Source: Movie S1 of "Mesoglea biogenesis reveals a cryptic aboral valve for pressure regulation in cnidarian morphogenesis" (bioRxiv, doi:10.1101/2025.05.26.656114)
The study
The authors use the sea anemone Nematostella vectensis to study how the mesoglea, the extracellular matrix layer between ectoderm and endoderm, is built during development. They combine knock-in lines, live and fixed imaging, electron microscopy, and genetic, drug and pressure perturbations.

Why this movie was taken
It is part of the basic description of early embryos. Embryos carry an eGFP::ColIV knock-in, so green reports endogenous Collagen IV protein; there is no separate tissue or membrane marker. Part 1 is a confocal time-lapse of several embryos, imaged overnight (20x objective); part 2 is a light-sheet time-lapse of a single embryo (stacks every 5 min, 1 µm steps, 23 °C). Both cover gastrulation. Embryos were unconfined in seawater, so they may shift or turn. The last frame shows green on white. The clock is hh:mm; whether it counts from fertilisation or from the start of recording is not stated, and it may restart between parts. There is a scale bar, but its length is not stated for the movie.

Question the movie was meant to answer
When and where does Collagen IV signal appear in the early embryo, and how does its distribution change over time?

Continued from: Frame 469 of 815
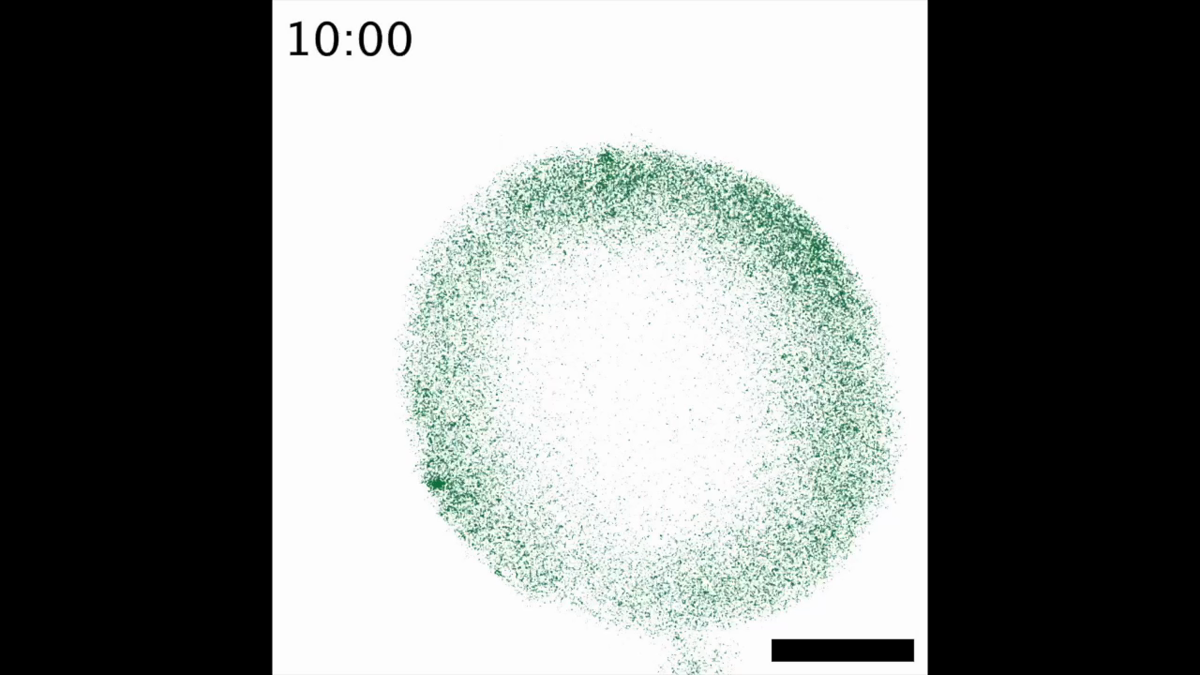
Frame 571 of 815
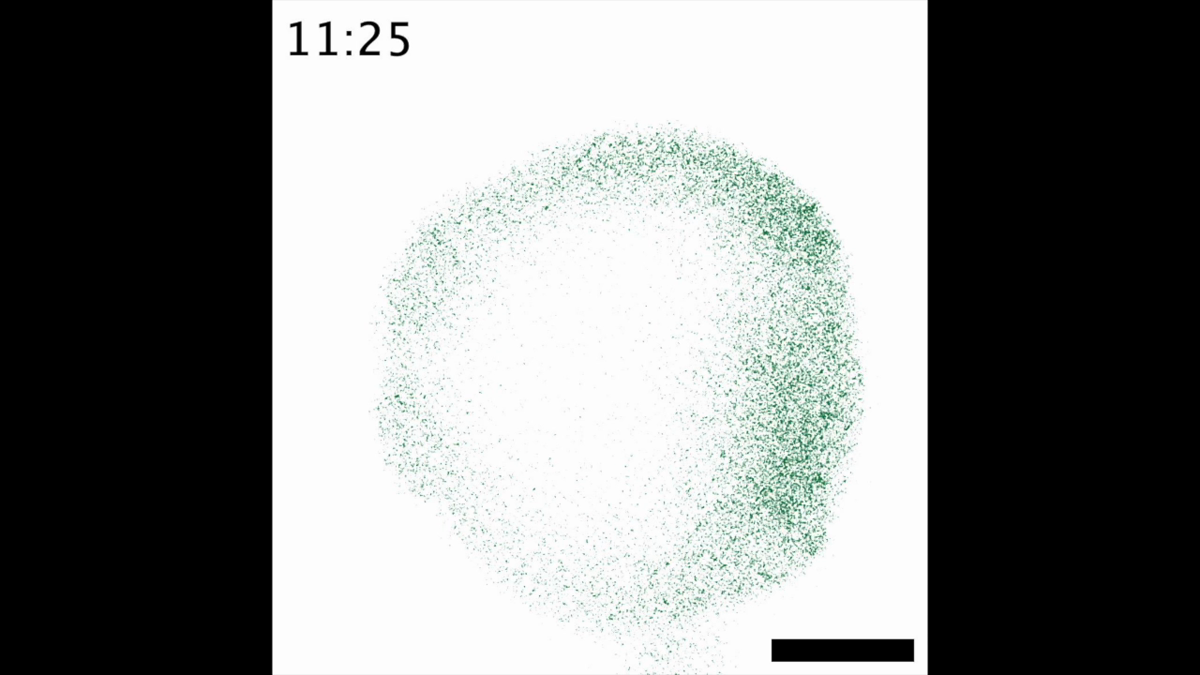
The embryo is becoming asymmetric: one broad sector of the blastula wall now stands out, which may be the start of a Collagen IV-producing territory. At 10:00 the signal ran around the whole epithelium; by 11:25 the opposite wall has fallen to about a third of its starting level while this sector is back near its own, with a new dense area toward its middle and inner depth. Most of the contrast thus comes from loss elsewhere. That loss is not a smooth decay: overall signal rebounds at 10:25, drops by about a third between 10:30 and 10:50, then levels off. Simple bleaching fits this poorly, and a change in illumination or in the optical section is likelier. After 10:50, however, the sector gains roughly a fifth while the opposite wall stays flat, so a small local rise, probably new eGFP::ColIV, may already be under way.

The sector's outer face flattens at 10:35–10:40, rounds up again from 10:45 to 11:10, and is flat once more from about 11:15. The first flattening therefore does not last and could be a shape fluctuation or turning; the second, with a wider signal band, would fit a thickening animal plate, but an oblique section could look similar. The diffuse signal fits protein within cells better than a basal sheet, and no invagination is visible. The marginal spot noted earlier has disappeared, supporting adhering material.

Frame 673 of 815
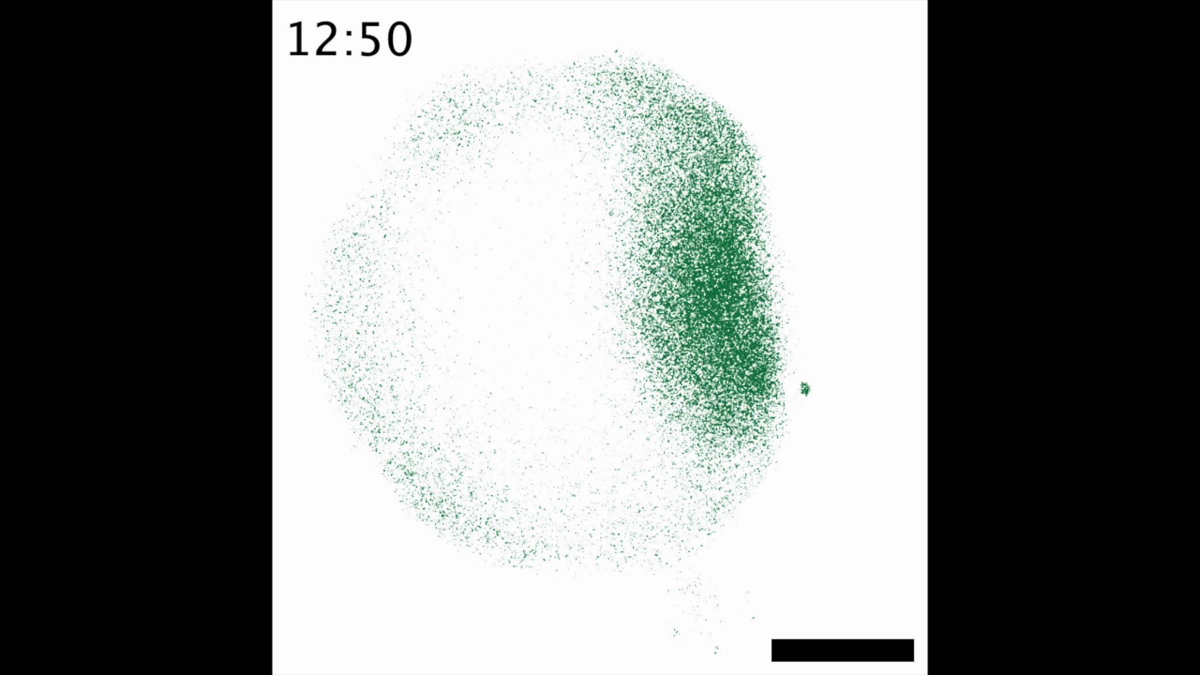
The light-sheet embryo is now clearly accumulating Collagen IV in one sector of its wall, so the asymmetry seen earlier has become a producing territory. Between 11:25 and 12:50 eGFP::ColIV there rises nearly threefold, most obviously from 12:05, while the opposite wall stays at its low level. Bleaching or uneven background alone would not make one sector brighten this much. The timing also roughly matches the confocal siblings, supporting a shared developmental clock.

At 11:25–12:10 the sector holds two denser areas, at its shoulder and farther along; between 12:20 and 12:35 the gap between them closes and they form one broad domain with a dense core. Cells between them may have caught up, but the embryo also shifts abruptly at 12:15 and the domain swings round by about 25° from 12:10 to 12:40, so a new section through the same cells could explain the fusion equally well.

The signal fills much of the wall's depth beneath a flattened outer face and forms no thin basal line, which fits protein inside tall cells of a presumptive endodermal plate. Oblique sectioning could exaggerate that thickness. The plate has not visibly folded inward, so accumulation again precedes overt invagination.

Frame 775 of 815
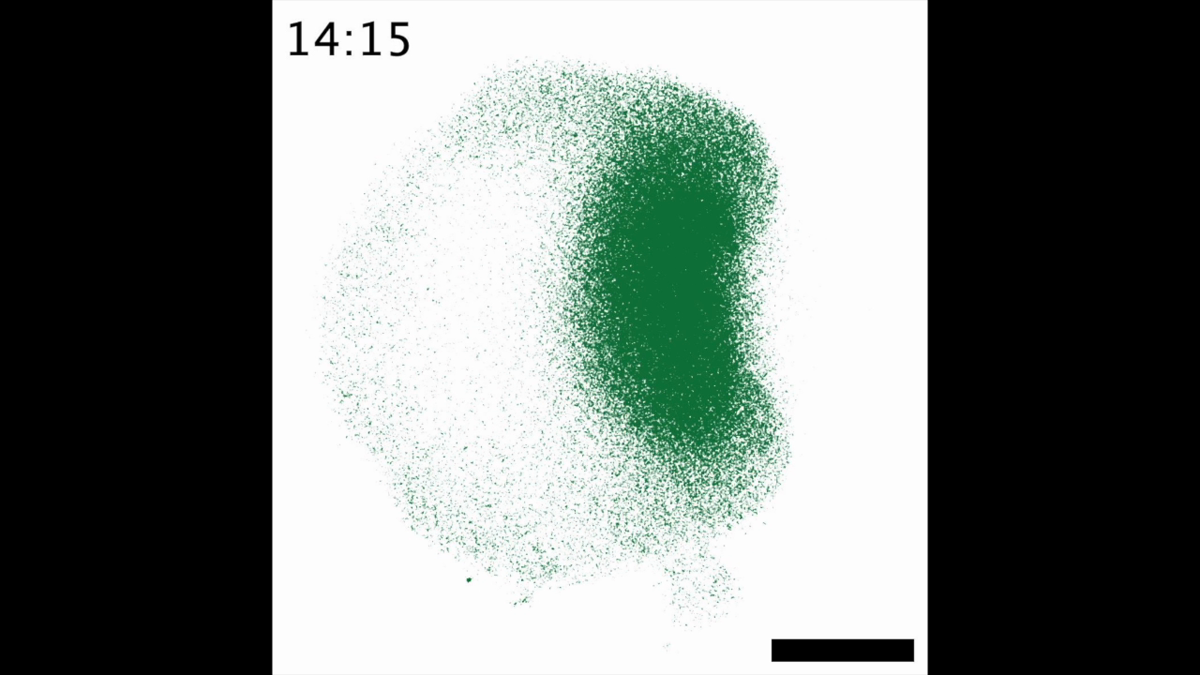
The Collagen IV-producing plate is starting to invaginate, which strongly supports its identity as the presumptive inner layer. Its outer face is nearly straight from 13:00 to 13:20, carries a shallow dip from about 13:30–13:35, and changes little more until 14:10. Between 14:10 and 14:15 the dent becomes nearly twice as deep, about 5% of the embryo's diameter, and the face is clearly concave; the embryo shifts in the same interval, so part of that sudden step may be a better view of an existing fold. The outer face moves inward while the plate brightens, which brightening alone could not produce; the inner face also bulges into the blastocoel, but stronger signal could exaggerate that. The shoulders flanking the dent, probably the future blastopore lips, carry much less eGFP::ColIV, so production is strongest in the cells that fold. In other Nematostella work, apical constriction at the future blastopore forms bottle cells and buckles the wall, with early gastrulae at 12–14 h (PMC3035026); cell outlines are not visible here, but the timing agrees.

Signal in the plate grows by more than two-thirds between 13:15 and 13:45, by which time the core is nearly solid. Collagen IV thus builds up for well over an hour before infolding, perhaps stocking the inner layer before it meets ectoderm. Signal still fills the plate's depth, consistent with mostly intracellular protein, though display saturation could hide a basal line. The fainter rise in neighbouring wall may be weak expression or scattered light.

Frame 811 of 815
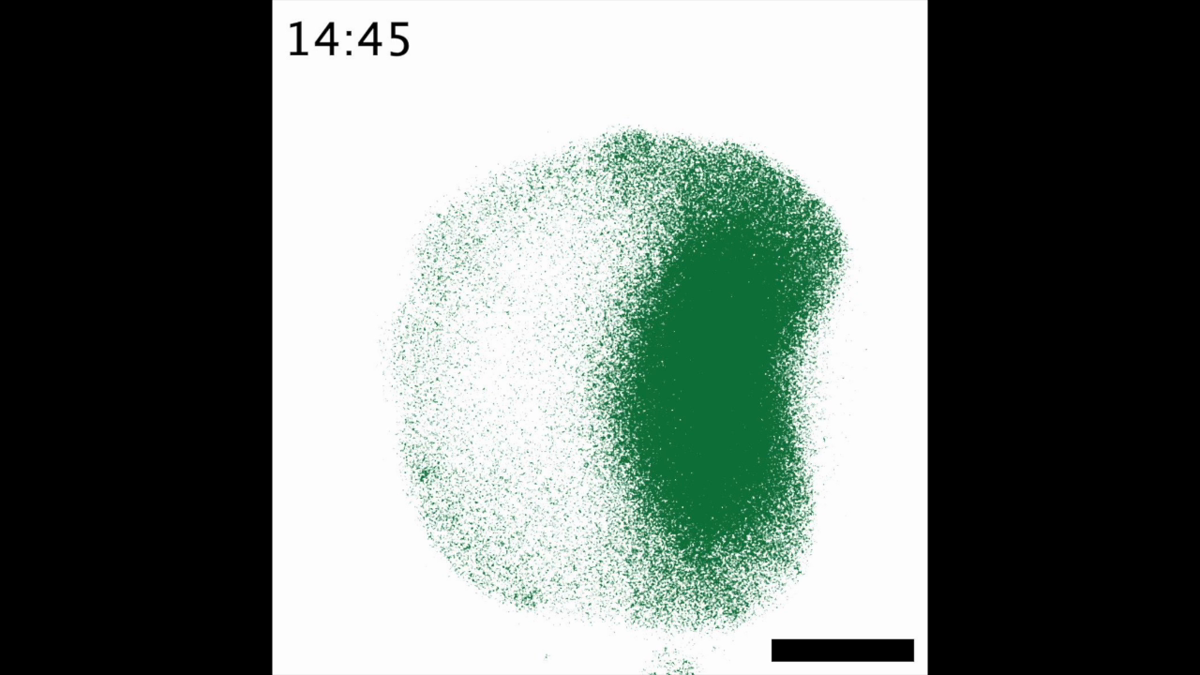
The endodermal plate keeps accumulating Collagen IV as gastrulation begins, but the fold does not deepen in this half hour. The dense eGFP::ColIV core grows broader and more solid from 14:15 to 14:45, and total plate signal rises by about 30%, so supply is probably still outpacing loss, though saturation hides any further rise within the core. The outer face stays concave throughout, supporting a real bend; its depth holds steady until 14:35 and is slightly less at 14:40–14:45. At the same time one lip stands out more and the other flattens while the embryo shifts, so turning may mask slow infolding.

Signal now reaches farther into the more prominent lip. Lip cells may be joining production, or the plate's edge may have turned into view. In other Nematostella work a separate territory is induced around the sinking cells at about 12–14 h (PMC12381260), so a lip with its own regulation is plausible, but no marker identifies it here.

The opposite wall brightens a little but stays near a tenth of the plate's level and shows no basal line; scattered light or turning could account for that. The movie thus supports Collagen IV production in presumptive endoderm before and during early invagination, but ends before the layers meet, leaving secretion and sheet assembly unresolved.

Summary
The Nematostella embryo starts making Collagen IV in a restricted cell territory while still a blastula, then folds that territory inward. In the confocal siblings, cleavage-stage embryos (04:00) pulse between spread and rounded forms and become smooth blastulae by 07:15, with only background specks. One embryo begins accumulating eGFP::ColIV at about 10:00–10:45, and others follow. Their domains fill in and brighten to about 15:00–17:00, after which the visible area falls by more than half by 18:00, through contraction, sinking beneath yolk or turning. In the light-sheet embryo, weak signal rings the whole wall at 10:00, probably yolk autofluorescence. One sector stands out by 11:25, mainly because the rest has dimmed, rises clearly from 12:05 and strongly after 13:15. Its outer face carries a shallow dip from about 13:30 and is clearly concave at 14:15, while its inner face bulges into the blastocoel, so the producing cells are probably presumptive endoderm. In other work, apical constriction drives this bending (PMC3035026). By 14:45 the plate is densely labelled, but the layers have not met. Collagen IV is probably still mostly inside cells, to be secreted basally later.

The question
The movie answers partly. It shows clearly that detectable Collagen IV appears locally and before overt infolding: confocal embryos have only background at 07:15 (frame 171) and a distinct, still grainy patch by 11:30 (frame 273), and the light-sheet embryo goes from weak asymmetry at 11:25 (frame 571) to a strong domain at 12:50 (frame 673). The domain then intensifies and bends inward (frames 775 and 811), which supports endodermal identity without a lineage marker. True onset is less certain because of eGFP maturation, yolk and detection limits. The movie does not show secretion, a continuous basal sheet or spread beneath ectoderm; saturation could hide early basal deposits.

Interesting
First, Collagen IV builds up for well over an hour before the plate bends. It might be stocked for later matrix assembly, or help the fold mechanically. The order is fairly certain, its function unknown. Knockdown or acute degradation, with the fold measured, would test a mechanical role; ER and secretion markers would locate the protein.

Second, two denser areas at 11:25–12:10 become one domain by 12:35. Cells may switch on unevenly and neighbours catch up, but the domain swings round by about 25° over the same period, so a changed section could mimic this. Confidence is low. Whole-volume imaging with nuclear labels and in situ hybridisation for Collagen IV mRNA would test it.

Third, weaker signal reaches the more prominent blastopore lip by 14:45. Lip cells may be joining production, or scattered light and turning may be responsible. Confidence is low to moderate. Unsaturated, registered imaging with markers for the inner layer and for the territory induced around it (PMC12381260), plus photoconvertible Collagen IV, would separate local production from spread.

